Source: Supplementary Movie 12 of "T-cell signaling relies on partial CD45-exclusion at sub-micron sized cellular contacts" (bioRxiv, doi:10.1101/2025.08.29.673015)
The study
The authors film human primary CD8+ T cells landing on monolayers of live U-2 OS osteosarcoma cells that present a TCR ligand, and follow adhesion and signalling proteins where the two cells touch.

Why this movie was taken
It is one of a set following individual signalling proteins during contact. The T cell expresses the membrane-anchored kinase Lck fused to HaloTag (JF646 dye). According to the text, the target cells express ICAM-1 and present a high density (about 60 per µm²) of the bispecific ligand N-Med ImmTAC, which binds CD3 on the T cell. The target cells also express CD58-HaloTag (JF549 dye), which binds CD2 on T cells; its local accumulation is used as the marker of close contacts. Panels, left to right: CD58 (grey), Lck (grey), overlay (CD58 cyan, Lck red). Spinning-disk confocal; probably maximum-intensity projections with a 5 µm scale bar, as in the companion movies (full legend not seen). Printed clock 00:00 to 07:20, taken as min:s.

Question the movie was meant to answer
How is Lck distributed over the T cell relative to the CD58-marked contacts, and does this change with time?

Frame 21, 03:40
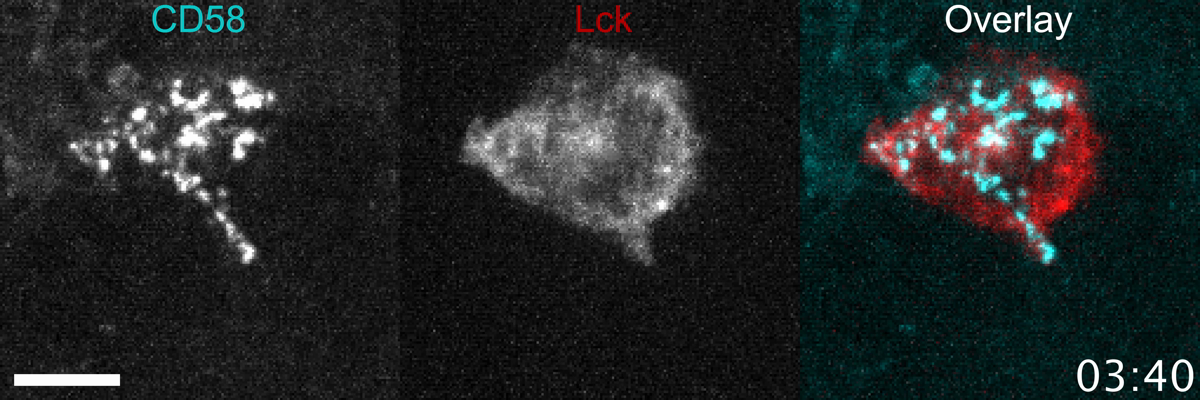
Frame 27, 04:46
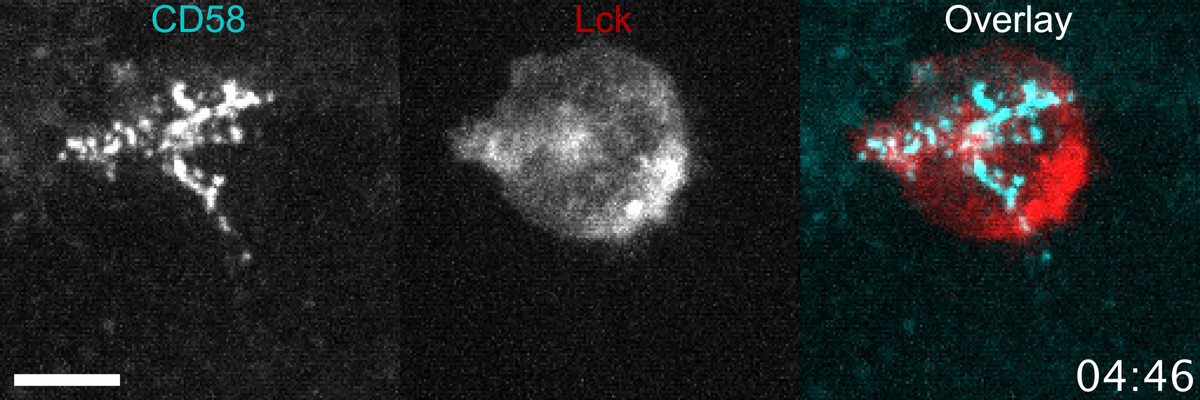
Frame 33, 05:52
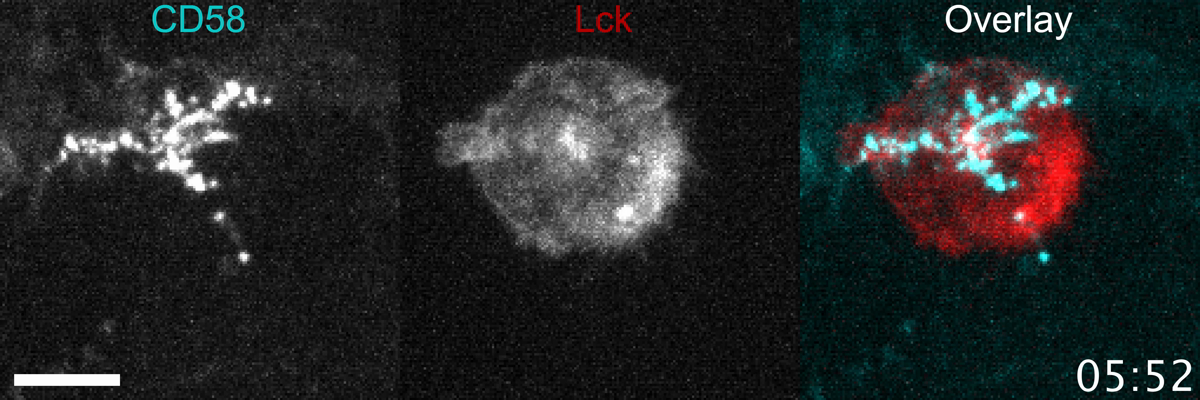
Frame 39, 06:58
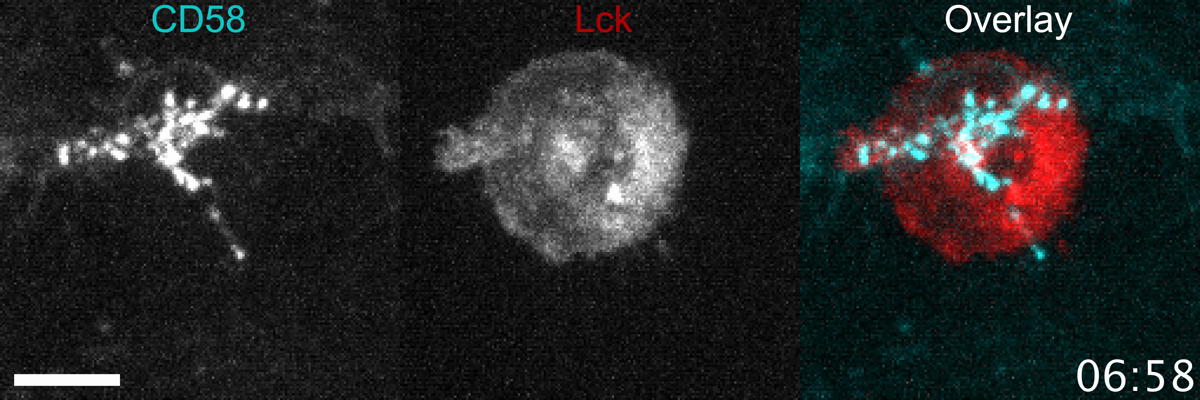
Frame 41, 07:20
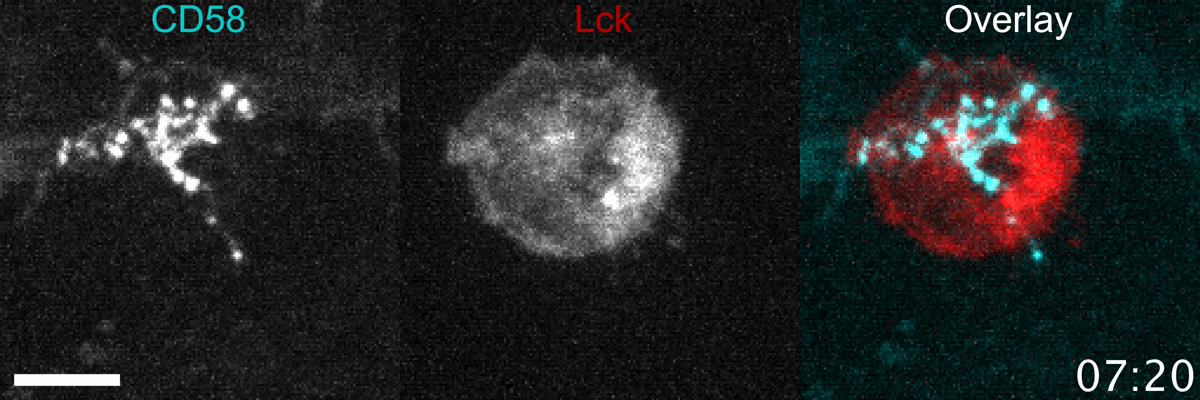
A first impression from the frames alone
An isolated contact outside the cell body gains CD58 while the tail withdraws. Seen: as the rear tail pulls in, a faint CD58 spot stays behind (04:02-04:24), remains almost fixed for about three minutes and becomes brighter. A second spot marks the tether's base, and a thin CD58 thread and faint Lck lie between them. Passive membrane debris would be expected to dim as CD58 diffuses away or bleaches. Inference: CD2 on a T-cell retraction fibre still traps mobile CD58, so a contact can keep growing without a cell body above it. If ImmTAC-bound TCR is also present, such an outpost might still signal or leave receptor-bearing membrane on the target. Neither CD2 nor TCR is imaged.

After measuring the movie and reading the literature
One tethered T-cell contact brightens at cell edge
In one T cell pulling in its tail on a tumour cell, a small contact left on a thin thread at the cell edge became about 1.7 times brighter in the adhesion protein CD58 over the following minutes, instead of fading; where the extra CD58 came from was not tested.

What could not be tested comes first. CD2, T-cell membrane and TCR are not labelled in this movie, nothing was photobleached, and only projections are available. The source of the CD58, and any signalling, therefore stay open. The only comparable spot in another movie does the opposite: it dims. The gain stands at 1 of 2 spots.

What is seen is simple. As this CD8+ T cell withdraws its tail, a faint CD58 dot stays where the tail tip had been, joined to the cell by a thin CD58 strand. Over ten unique time points its tracked, background-corrected CD58 rises. From frames 25-31 to 33-41 the mean rises 1.70-fold, far above the empty-aperture noise. Target membrane elsewhere dims slightly, so gain and bleaching are excluded. The rise is two steps followed by a plateau.

The first reader overstated its isolation. The dot drifts 0.52 um. It lies beyond the half-maximum Lck edge in all ten frames but within the faintest Lck contour in all ten. Lck there exceeds the level at matched distances in nine of ten frames, and bleed-through is unlikely. I infer an attached contact on a retraction fibre. Nor is the brightening unusual: five of ten similar puncta under the cell brightened more than this one, some by merging, and five dimmed.

Capture of fresh CD58 is plausible, because CD58 build-up marks T-cell contacts in this system and correlates with contact duration on bilayers (PMC10036606). Yet the inner end of the strand loses about as much CD58 as the tip gains, and total tail CD58 is flat from frame 29. Flow along the strand is equally likely. A target-cell fold or changing geometry remains possible.

In Movie 11 a CD58 dot 0.6-1.15 um outside the body holds ZAP70 for four time points, about as bright as the cell body. Recruitment was not separated from cytosolic filling, and the dot loses CD58 as it is reeled in. Movies 2 and 6 showed no clear case in the sampled frames; 9 and 10 cannot test it.

Both dots are visible but unremarked in Figs S6c and 4c. Figure and movie clocks differ about 1.5-fold by my visual matching, so rates are uncertain. T-cell microvillar membrane left on antigen surfaces is already known (PMC6128830). What remains new is one example of a fibre-end contact that brightened after withdrawal. Bleaching such a dot, with CD2 and membrane labelled, would separate capture from flow.

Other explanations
Redistribution along the thread (about 35%): inner spot loses about 12,700 units, tip gains about 11,000, and total tail CD58 is flat from frame 29 to 41 (65,616 to 68,848). Against: most of the inner loss is in frames 23-27, but the second tip step is at 31-33. Target-cell filopodium or fold (about 15%): a faint CD58 cloud appears beside the spot in frames 33-37. Against: Lck excess and position at the former tail tip; in frame 37 there is no Lck excess. Focus or projection geometry (about 15%): maximum projections of 15-20 planes at 0.25 um limit simple defocus, but a tilting fibre could mimic either step; fitted width does not narrow consistently. Global gain or bleaching: excluded. Severed passive debris (about 5%): the thread persists and the spot does not fade, though severance cannot be ruled out at this resolution.

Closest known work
Nearest opened: PMC6128830 (keyword passages): activated T cells leave TCR-bearing microvillar particles on antigen surfaces, needing adhesion and TCR signalling. Same: T-cell membrane left attached beyond the body. Differs: severed particles, no CD58 time course. PMC10036606 (keyword passages): CD2-CD58 accumulation stabilises microvillar contacts, and CD58 peak correlates with contact duration (r=0.75). Same: CD58 build-up and persistence. Differs: contacts under cells on bilayers. Abstract only, not opened: PMC11473597 (migrasomes grow at tips or junctions of retraction fibres), PMC10205730 (TCR shedding with microvilli), PMC11969063 (review of close contacts). Left as new: only that one contact at the end of a T-cell thread brightened in CD58 after the tail withdrew.

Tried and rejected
Fixed aperture: signal falls late because the spot drifts, so I tracked it. Bleed-through into Lck: no excess at CD58-bright target structures. Global bleaching or gain: rejected. Gaussian fits failed in frames 17-21 and 37 and were not used. Comparison with other puncta: merging and saturation make it qualitative, and it shows that growth here is not unusual. Movie 9 as a TCR test: haze hides the cell edge. Movie 11 as a repeat of the gain: came out negative.

